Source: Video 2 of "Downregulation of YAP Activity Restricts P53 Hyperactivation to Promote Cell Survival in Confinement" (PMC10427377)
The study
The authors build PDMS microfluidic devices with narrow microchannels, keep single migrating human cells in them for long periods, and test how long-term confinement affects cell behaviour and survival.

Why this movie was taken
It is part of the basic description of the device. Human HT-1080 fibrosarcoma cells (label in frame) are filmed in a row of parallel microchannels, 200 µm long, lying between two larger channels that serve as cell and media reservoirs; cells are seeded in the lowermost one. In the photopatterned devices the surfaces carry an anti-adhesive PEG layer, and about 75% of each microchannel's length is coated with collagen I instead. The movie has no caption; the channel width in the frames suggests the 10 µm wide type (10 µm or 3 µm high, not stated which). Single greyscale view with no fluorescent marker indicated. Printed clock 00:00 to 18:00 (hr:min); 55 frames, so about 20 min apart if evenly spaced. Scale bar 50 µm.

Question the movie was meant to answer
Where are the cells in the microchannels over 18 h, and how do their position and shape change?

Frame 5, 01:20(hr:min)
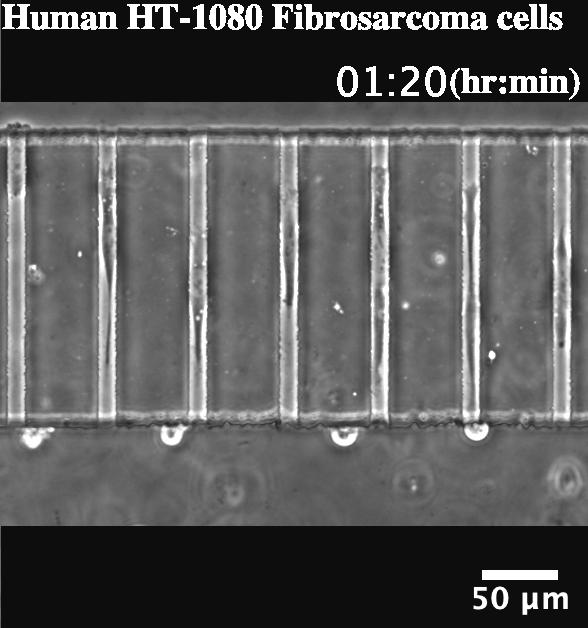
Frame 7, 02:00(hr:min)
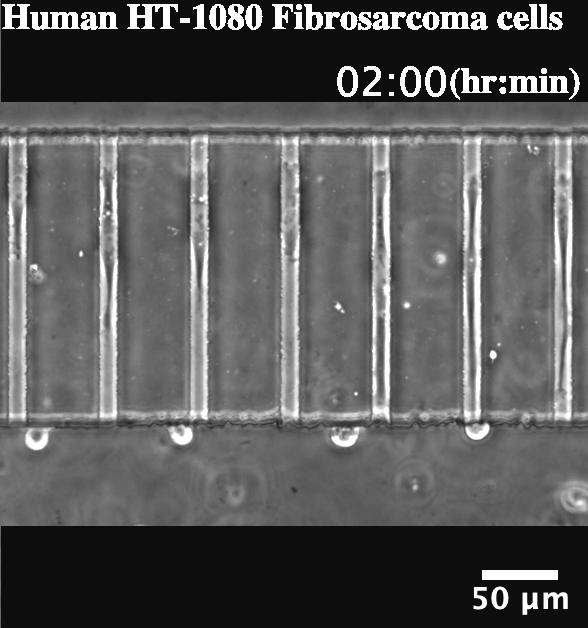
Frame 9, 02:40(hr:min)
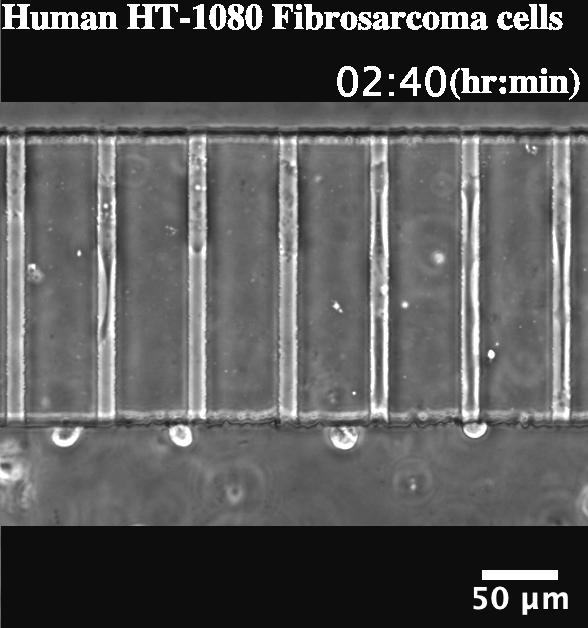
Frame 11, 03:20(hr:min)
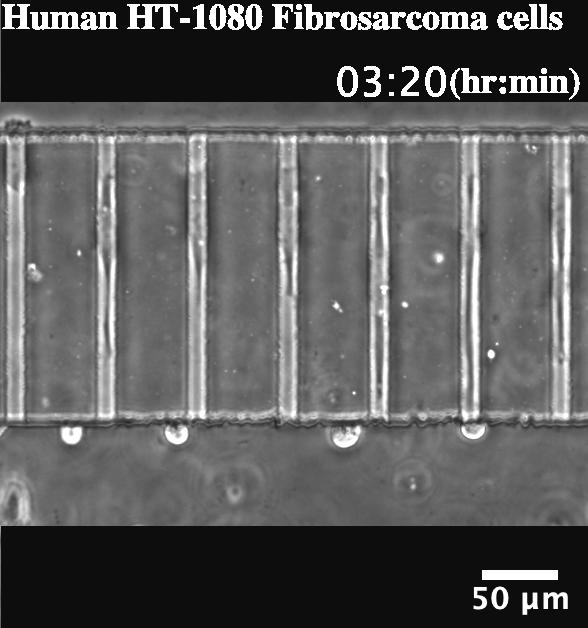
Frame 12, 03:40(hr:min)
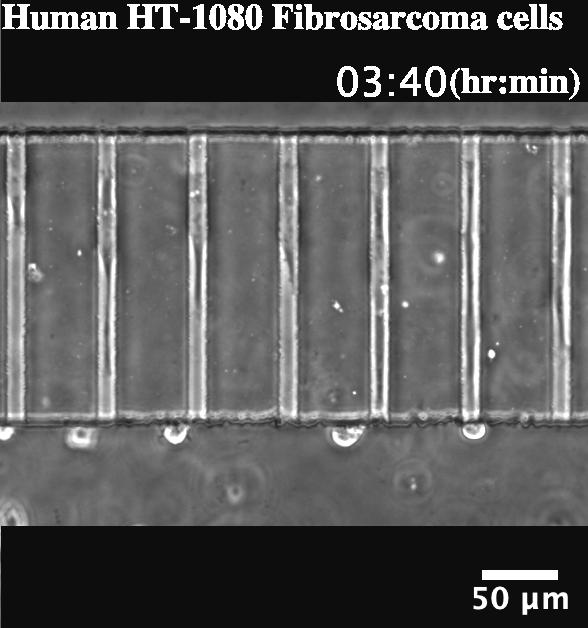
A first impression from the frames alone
Hourly shuttling of one cell at the exit, with both ends moving together. Seen: ruffled material appears outside the far exit at 01:20, 02:20, 03:20, 04:20, 05:20 and (per notes) 06:20. Each time the inner end is pulled toward the exit, and it re-extends when the material vanishes. Six events, all three frames apart, give a mean period of about an hour, though each event is timed only to 20 min. Inference: random loss of grip on PEG would give irregular intervals. The regularity suggests a relaxation oscillator at the border, such as Rac/RhoA dominance passing between ends, or slow build-up and release of tension. The background mentions no rhythm.

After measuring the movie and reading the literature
Cell repeatedly pokes out and pulls back
One cancer cell near the non-stick end of a narrow channel pushed out of the exit and drew back six times in about five hours, with its two ends shifting together, but pictures taken every 20 minutes from a single cell cannot show that it keeps regular time.

The missing tests come first: faster imaging, more cells and any adhesion or Rac/RhoA readout are absent, so neither the rhythm nor its cause can be settled here.

The movement is real. Between 01:20 and 06:20 one cell in the leftmost channel pushes ruffled material out of the far exit six times. Its ends are linked: in 7 of 7 event frames the inner end lies 34-45 um from the exit, against a mean of 61 um otherwise, with rank correlation -0.88 over frames 5-20. Stationary debris does not follow the events; the wall band is borderline in frames 5-20 (p=0.067). After frame 20 the cell withdraws and does not emerge again.

The rhythm is weaker. At a 150-pixel cutoff 5 of 5 onset intervals are 3 frames, and the lag-3 autocorrelation is 0.73. At 50 pixels the same record gives 3, 3, 3, 2, 4 (a check numbers). The spectral peak has p=0.03 against shuffling and 0.12 against correlated noise, and the inner end alone is not significant. Turning points in pure noise also average three frames apart. A process with a recovery time and 10-20% scatter gives five equal intervals in 28-5% of runs, and cycles of 30 or 15 min would look the same. Regularity therefore does not require an oscillator.

It does not repeat: of three cells that emerge, only this one is near hourly. Channel 4 emerges twice, 14 frames apart. A cell in s002 stays out for 24 frames. In s003 none emerges; some shuttle along the coated part, one of four tracked with a cycle near 4 h.

The simplest account is failed escape. The paper leaves the far quarter of each channel on PEG and puts serum in the far reservoir. A cell at the end of the collagen is lured out, finds no grip and is drawn back. The setting is documented; the loss of grip is inferred, and the s002 cell that stays out counts against it as a general rule.

The paper uses these videos only for entrapment. Figures 1 and 2 and the supplement text show no such time course. The nearest paper opened, PMC7153896, reports quasi-periodic reversal at PEG lane ends; a review, PMC11062138, covers oscillating ends and periodic HT-1080 motion. What remains new is one confined cell emerging repeatedly through an exit with linked ends: a new case of a known kind.

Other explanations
1. Self-sustained relaxation oscillator (Rac/RhoA or tension), period about 60 min. For: 5 of 5 equal onset intervals at 150 px, lag-3 ACF 0.73. Against: spacing changes with the cutoff; AR(1) p=0.12; inner end not significant; 1 of 3 exit cells. 12%.
2. Faster cycle aliased by 20-min sampling (30, 15 or 12 min). For: exact aliases, three-frame period close to the two-frame sampling limit. Against: partial protrusions at frames 10, 15, 16, 18 suggest rise and fall over 20-40 min, but do not exclude it. 15%.
3. External rhythm (pressure, heater, stage, focus). For: channel 4's first event falls in frames 17-18; wall band rho 0.45, p=0.067. Against: debris does not follow, other channels follow weakly, and channel 4's second event comes when channel 1 is quiet. 4%.
4. Debris or a second cell at the exit. Against: six appearances centred on the mouth, in step with the inner end (rho -0.88). The hidden junction keeps it from being zero. 2%.
Remainder: unlisted causes.

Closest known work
Nearest: PMC7153896 (opened, passages). MDA-MB-231 on fibronectin lanes ending in PEG move quasi-periodically; they depolarise at the PEG and repolarise; reversal about 100 min whatever the lane length; no periodic motion on 70 um lanes. Same: cycles set by a non-adhesive end. Differs: open 2D lanes, whole-cell travel, no exit.
PMC11062138 (opened, passages): review of 1D migration; states with one or both ends oscillating independently of reversals, stick-slip as oscillator, faster repolarisation at non-adhesive ends, and periodic motion of zyxin-depleted HT-1080 (Fraley 2012, cited there, not opened). Differs: no confined exit.
PMC12392504 (opened, passages): limit-cycle hopping of MDA-MB-231 on two-state patterns. Differs: islands and bridge.
PMC7380942 (opened, passages): Rac1/RhoA oscillation at the front with waves to the rear; no adhesion border.
PMC10014943 (opened, passages): Rac/Rho/paxillin relaxation and mixed-mode oscillations, model and CHO-K1.
PMC8942371 (not opened, abstract): Rac1/RhoA timing in protrusion-retraction cycles.
Left as new: one confined cell emerging repeatedly through an exit and returning, with linked ends.

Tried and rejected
Focus, stage and wall artefacts: not supported as the cause, though the wall band in frames 5-20 is borderline (p=0.067). Common external drive: not supported. Period 3 in other cells: channel 3 inner end weak (ACF 0.22), channel 4 none; in that run the channel 1 tracker failed, jumping to wall texture, so channel 1 numbers come from checks checked by eye, and channel 3/4 tracks are only rough. First exit metric for s002/s003 used the wrong edge and gave zeros; discarded and rerun, which detects the known events in main channels 1 and 4; slow rises late in s002 are edge drift. White-noise minima also average 3 frames apart, so inner-end spacing alone is no evidence. Cutoff dependence of the equal intervals was found on rechecking a check's numbers. Not possible here: faster imaging, inhibitors, biosensors.

